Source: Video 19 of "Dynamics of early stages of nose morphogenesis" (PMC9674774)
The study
The author films living chicken embryos by time-lapse video microscopy, after dissection steps that expose the face, to follow how tissue moves and deforms as the nose forms.

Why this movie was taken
It is one of several close views of the nasal region during the period of nasal pit formation, in the hours after the eye has formed. Listed as 10X magnification, on a Nikon Eclipse microscope. Single panel, white light, greyscale; no staining or fluorescence, so contrast reflects tissue relief and thickness (a double slit is used to enhance it). No experimental treatment is mentioned. Labels in the first frame mark the lens of the eye (upper left) and the nasal territory (arrow, lower right). Scale bar 250 µm. No clock is printed in the frames shown; the frame interval and total duration are not known.

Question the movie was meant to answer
How do the nasal territory and the tissue between it and the eye move and change shape during this period?

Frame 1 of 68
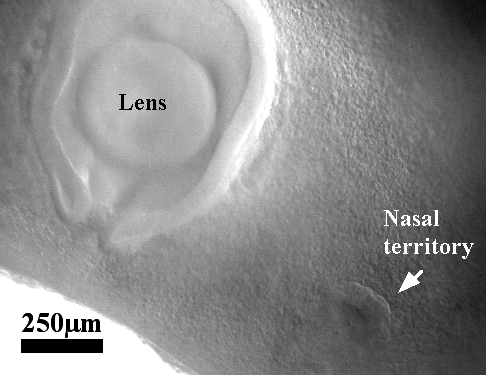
This is the side of a living chick embryo's face, where the eye is already built and the nose is just beginning to form. The lens, roughly 400 µm across, sits inside the cup of the future retina. The cup's rim is interrupted on the side nearest the free tissue edge, most likely at the optic fissure, the ventral gap through which vessels and mesenchyme normally enter the eye.

Between eye and nose lies a continuous sheet of surface ectoderm. From other work, it covers loose mesenchyme, largely derived from neural crest; the fine pebbled relief here is probably cell-scale texture, but unstained light cannot assign it to either layer.

In chick embryos generally, the olfactory placode thickens and then sinks into a pit as its cells change shape and the surrounding nasal swellings grow. The pit later gives rise to the olfactory epithelium. The nasal territory already has a curved, raised lip on one side of a shallow, darker hollow, while its opposite border is still indistinct, so invagination has probably begun, unevenly.

The movie asks whether this rim sharpens and closes, and whether the tissue between it and the eye flows, stretches or folds as it does. A single frame cannot show movement.

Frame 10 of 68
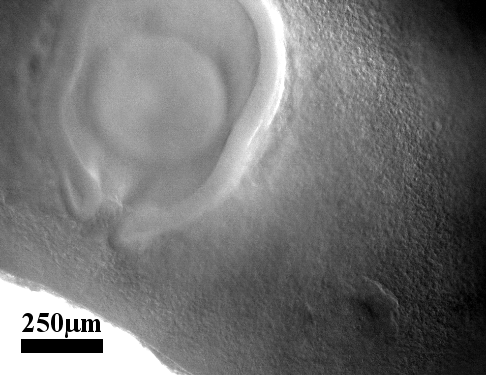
The face has shifted by one step and its parts have kept their places relative to each other. The first nine frames hold a single image, so everything that differs here happened across one recording interval. Eye, optic fissure and nasal territory move together by 31–34 µm, obliquely away from the free tissue edge, which stays nearly in place. Their spacing changes by less than 1%, so the tissue between them travels as a unit, with no obvious fold. Tissue near the edge has probably stretched or rolled into view, although tilting of the head could contribute.

The nasal territory keeps the form it already had: a curved, raised lip round one side of a darker hollow, with a short faint ridge on the side toward the eye. The lip looks a little more broken and the hollow stands out more. In placodes generally, apical narrowing and growth of the surrounding swellings bend the tissue inward. Here, however, the whole view has dimmed by nearly a fifth and the focus has moved toward the surface, blurring the lens and coarsening the pebbled texture, so this one step does not show new bending. The optic fissure remains open.

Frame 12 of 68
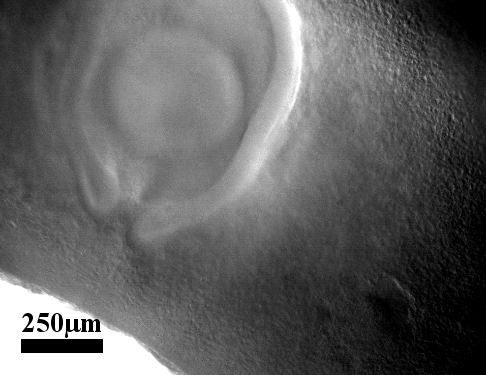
The whole side of the face keeps sliding or turning as one block. Eye, optic fissure and nasal crest each travel about 50 µm in the same direction, in two similar steps of about 25 µm, no faster than the single step before. Their spacing hardly changes and no fold appears, so the tissue between eye and nose carries the motion without visible stretching.

The free tissue edge keeps its outline. That is what a rounded head rolling about its axis would show, with new surface turning into view at the silhouette, and a motion shared by the whole face makes rolling or a postural shift more likely than local cell rearrangement. This weakens my earlier suggestion of stretching near the edge. Shear there remains possible.

The nasal crest keeps its shape. Its hollow is darker, but so is the surrounding face, as expected if the surface tilts, so this is not evidence of further invagination. The fissure remains open.

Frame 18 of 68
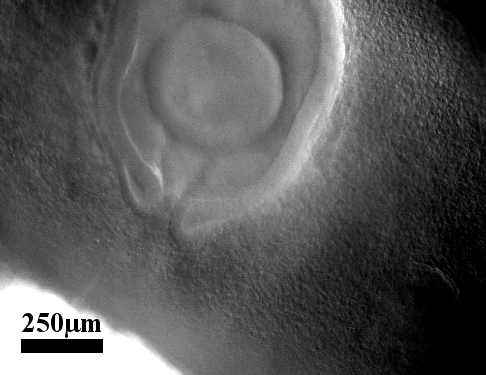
The face keeps turning or gliding as one block, so the motion is sustained. Lens, optic fissure and nasal crest each travel about 130 µm, roughly 20–25 µm per interval, close to the pace of the steps before. A brief postural twitch would not last this long. Progressive head rolling or bending, or slow drift of the dissected embryo, fits better; the movie cannot say what drives it.

The eye–nose distance stays within about 1%, so the intervening tissue is carried along with no obvious stretch or fold. Tissue between fissure and free edge widens while the edge advances far less. The new strip there is smooth and blurred, as expected of a surface curving away and rolling into view, though stretching or shear is not excluded.

The nasal crest reads as a thin rounded arc, and the lens has sharpened as the focus changed. The crest's changing crispness is therefore at least partly optical and does not establish deeper invagination. The fissure remains open.

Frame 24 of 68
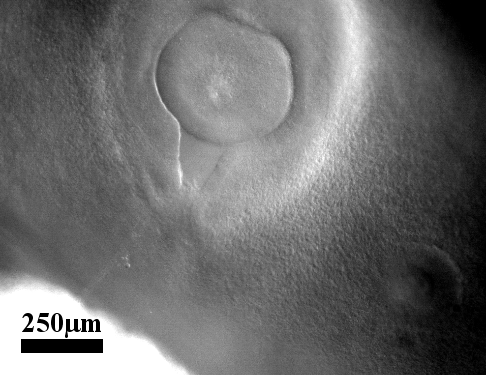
The face stops its sustained glide, and the nose starts to draw closer to the eye. Lens and nasal lip each advance about 45 µm until frame 21. The lens then almost stands still, drifting back by about 10 µm, while the nose travels about 40 µm back toward the eye. Their spacing, steady at about 915 µm until now, falls to about 860 µm (6%). Surface texture shows where this happens: the strip between the eye's rim and the pit shortens, while the pit and the skin just beyond it move together. No fold appears. Compaction of that strip, or foreshortening as the head turns and the strip slopes more steeply away, could each produce it. The stop itself argues against steady one-way rolling; posture or settling of the dissected embryo seems likelier than growth.

The nasal territory reads as a rounded bowl with a dark central hollow and a broader curved lip, the best sign yet of a forming pit. However, it emerges as focus moves outward, bringing the pebbled surface over the eye and a granular patch over the lens into view, so the movie cannot say how much it deepened.

The same focal shift explains why the optic cup's margin now hugs the lens: the cup probably narrows toward its opening rather than having tightened. Its fissure still shows a wedge-shaped gap.

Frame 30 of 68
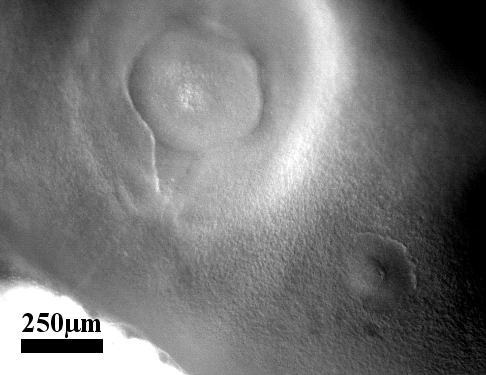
The face reverses its glide while eye and nose keep drawing together. After a brief pause, both travel toward the free tissue edge, fastest at about frames 25–26 and then slowing. The nose moves about 140 µm and the lens about 95 µm, closing another 75 µm (about 9%), the fastest approach so far. Texture again shows the intervening ectoderm shortening, with no fold, while the pit and the skin beyond it travel as one piece. The shortening therefore lies between eye and nose, not across the pit. The sheet may be compacting there, or turning of the head may foreshorten a strip that slopes between the bulging eye and the nose. The fissure's far end also comes about 4% closer to the lens, which fits some turning, although lens width is nearly unchanged.

The nasal territory is now a clear pit: a crisp lip curves round the hollow, with a small dark recess at its centre. Focus is sharper here and softer on the lens, so this shows the pit better without proving rapid deepening. The pit stays about 210–220 µm across, giving no sign yet that its opening is closing. The second border of the optic fissure fades with focus, so it cannot be judged to be fusing.

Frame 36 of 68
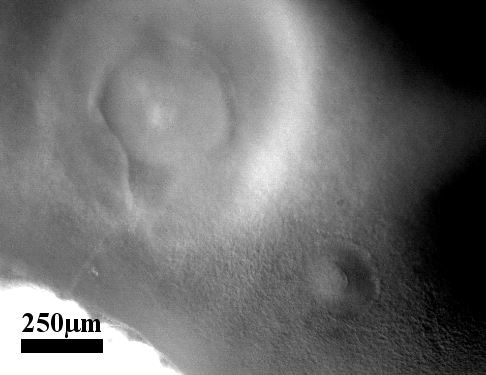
The face keeps gliding toward the free tissue edge, now at a fairly even pace. Lens, fissure and nose each travel roughly 90–110 µm, and a surface speck near the edge moves with them while the edge itself hardly shifts. The strip between fissure and edge therefore narrows, probably because the rounded head rolls that surface out of view, reversing the earlier widening.

Eye and nose converge by another 35–40 µm (about 5%), about half as fast as before and still without a visible fold. The lens-to-fissure distance shrinks by a similar fraction (3–4%), although lens width changes little. A shortening shared by eye and intervening sheet favours a changing angle of view over compaction confined to that sheet, but does not exclude compaction, because lens and fissure lie at different depths.

The nasal pit stays about 215 µm wide, so its mouth is not measurably closing. Its small recess now reads as a curved inner step beside a shaded crescent, while lip and lens soften. Focus has probably passed deeper into the hollow, which supports a bowl with real depth but does not show it deepening.

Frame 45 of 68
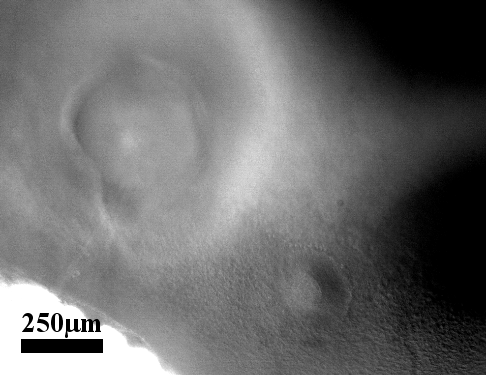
The face keeps rolling or gliding toward the free tissue edge, but more slowly: roughly 10–12 µm per interval at the eye, against 16–20 before. The fissure travels about 95 µm, the surface speck beyond it only 55–60 µm, and the edge almost nothing. That gradient is what a curved surface turning over its own silhouette should give, although crowding of tissue against the edge could look similar.

Eye and nose converge by only about 20 µm more (under 3%), now with the eye moving slightly farther than the nose and more steeply, so the line joining them swings by about 2°. Lens and fissure also come about 4% closer. Convergence is thus fading sooner than the glide; turning could account for all of this, and compaction is not excluded. No fold appears between eye and nose.

The nasal pit remains roughly 205–215 µm across, with no measurable closure. A row of bright beads, perhaps rounded surface cells, is clearer just outside its lip on the eye-facing side, while the inner step has softened, more likely from focus than from loss of depth. The optic fissure still shows a wedge-shaped gap.

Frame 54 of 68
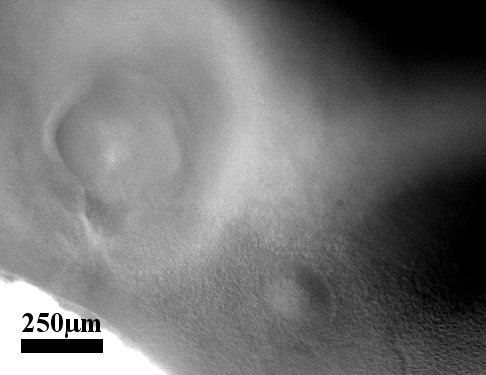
The face keeps gliding toward the free tissue edge, but it is still slowing: the lens travels about 65 µm over nine intervals (roughly 7 µm each), the fissure about 60 µm and the nasal pit about 50 µm. The eye again moves more steeply than the nose and swings the line between them by a degree or two, yet their spacing shrinks by only about 5 µm (under 1%). Convergence has nearly stopped while the glide goes on, so the glide and the shortening are not simply one motion. Either compaction has run its course, or the head now moves in a direction that no longer foreshortens this strip. The intervening ectoderm shows no fold.

The nasal pit stays about 215 µm wide. Its lip and inner shading soften while the pebbled ectoderm around it stays crisp, probably because focus now favours the surrounding surface rather than because the pit is flattening. A thin, curved line beyond the pit, away from the eye, has become clearer and travels with the face. It could be a shallow ectodermal crease or a vessel; unstained light cannot distinguish them. The optic fissure still shows its wedge-shaped gap.

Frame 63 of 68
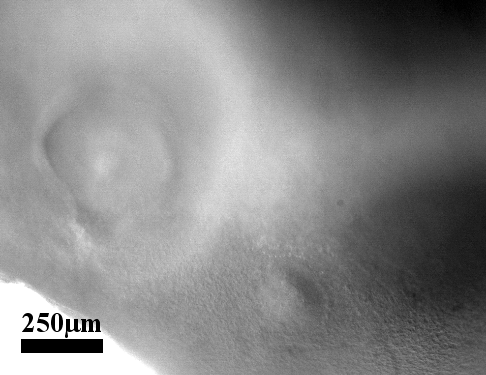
The face keeps creeping toward the free tissue edge and is still slowing: the eye travels about 40 µm (4–5 µm per interval), the optic fissure about 35 µm and the nasal pit only about 25 µm. The edge itself now shifts outward by roughly 15–20 µm, so some of this motion is probably whole-head drift or settling. The fissure still gains on the edge, as expected if the curved surface is also rolling over.

Eye and nose no longer come measurably closer. The eye moves down past a nose that slides mostly sideways, so the line joining them swings by a degree or so while its length stays the same within a few micrometres. Lens width hardly changes and the intervening ectoderm shows no fold, so whatever shortened this strip earlier has ceased.

The nasal pit's shaded crescent is narrower and its outer lip fainter, but pit, lens border and fissure all soften together. Focus change or tilt therefore explains this better than closure. The fissure's wedge is fainter for the same reason, with no sign of fusion.

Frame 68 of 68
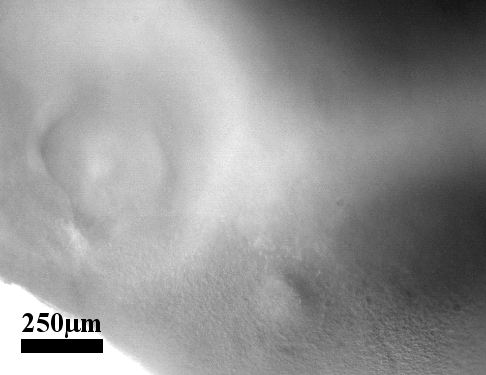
The face has almost come to rest. Eye and optic fissure creep only another 15 µm or so toward the free tissue edge (about 3 µm per interval, roughly two-thirds of the earlier pace), and the nasal pit moves about 10 µm or less. The edge itself shifts outward by a similar small amount, so slow drift or settling of the whole head could now account for most of the motion, with little rolling left.

Eye–nose spacing again stays the same within a few micrometres. The shortened strip does not spring back as the face settles, but that alone cannot separate lasting compaction from a head that stays turned.

The pit's crescent and lip blur together, pointing to focus or tilt rather than flattening. The movie ends with an open nasal pit, an intervening ectoderm without visible folds and a fissure showing no sign of fusion; it documents the pit's shape better than its deepening.

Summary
In chick embryos generally, the nose begins as a placode of thickened ectoderm that bends into a pit, while crest-derived mesenchyme and growing swellings shape its surroundings. Times here are frame numbers, because interval and clock are unknown; frames 1–9 hold one image, so the movie has 60 real time points.

At frame 1 the nasal territory is a shallow hollow with one raised lip. The face first glides as a block away from the free tissue edge, about 25 µm per interval until frame 18, and halts at about 21–22. From about 25 it returns, slowing until nearly at rest at 68. Rolling, settling or posture could all drive this; growth alone would not readily explain the reversal.

Eye and nose hold a spacing of about 915 µm to frame 18. They then converge to 860 µm (24), 785 (30), 745 (36) and 725 (45), and stay near 720 µm to the end, some 20% in all. The nasal territory reads as a clear pit by frame 30, about 215 µm wide, and its mouth does not measurably narrow while its borders remain readable. The optic fissure shows no visible fusion, though it is badly blurred late; in chick, fusion starts only at about 5.5–6 days (PMC7829581).

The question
The movie answers this partly. The nasal territory moves mainly with the face, but between about frames 19 and 45 it also draws closer to the eye. Frame 30 shows its pit shape best, but focus shifts prevent any measurement of deepening, and late blurring hides its lip.

The tissue between eye and nose first travels without stretching, then shortens without a visible fold. Over frames 18–30, surface texture places the shortening between the eye's rim and the pit; the pit and the skin just beyond it move as one piece. The paper's caption for Video 19 describes a strong contraction of the nasal territory. The convergence is real in projection, but this movie does not show the pit itself contracting. Head turning could produce it by foreshortening a sloping strip, and the lens–fissure distance also shrinks, by about 14% from frames 24 to 68. Compaction remains possible, and I cannot choose between them.

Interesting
The pit's lip is strongest on the side away from the eye (1, 30), which could mean that bending or swelling growth starts there. I am moderately sure of the asymmetry but not its cause, because oblique lighting favours some edges. Rotating the illumination, or imaging labelled membranes in three dimensions, would test it.

Eye–nose shortening does not follow the glide: it begins while the outward glide is slowing, peaks at about frames 24–28, and has nearly ended by 45, although the eye glides about 120 µm farther. That could reveal a regional contraction with its own timing, or a changing axis of head turning. My confidence in the apparent shortening and its timing is high, in compaction low. Tracking labelled ectoderm and mesenchyme in three dimensions, with the head held still, would separate them.

A pale spot near the lens centre, compact by about frame 20–22, turns granular by 24 as focus reaches the surface, and persists as a blurred patch (54, 68). It might mark rough ectoderm or remnants where the lens vesicle closed, but light focused by the lens is equally plausible, so confidence is low. Optical sections with nuclear and cell-death labels would show whether cells lie there.

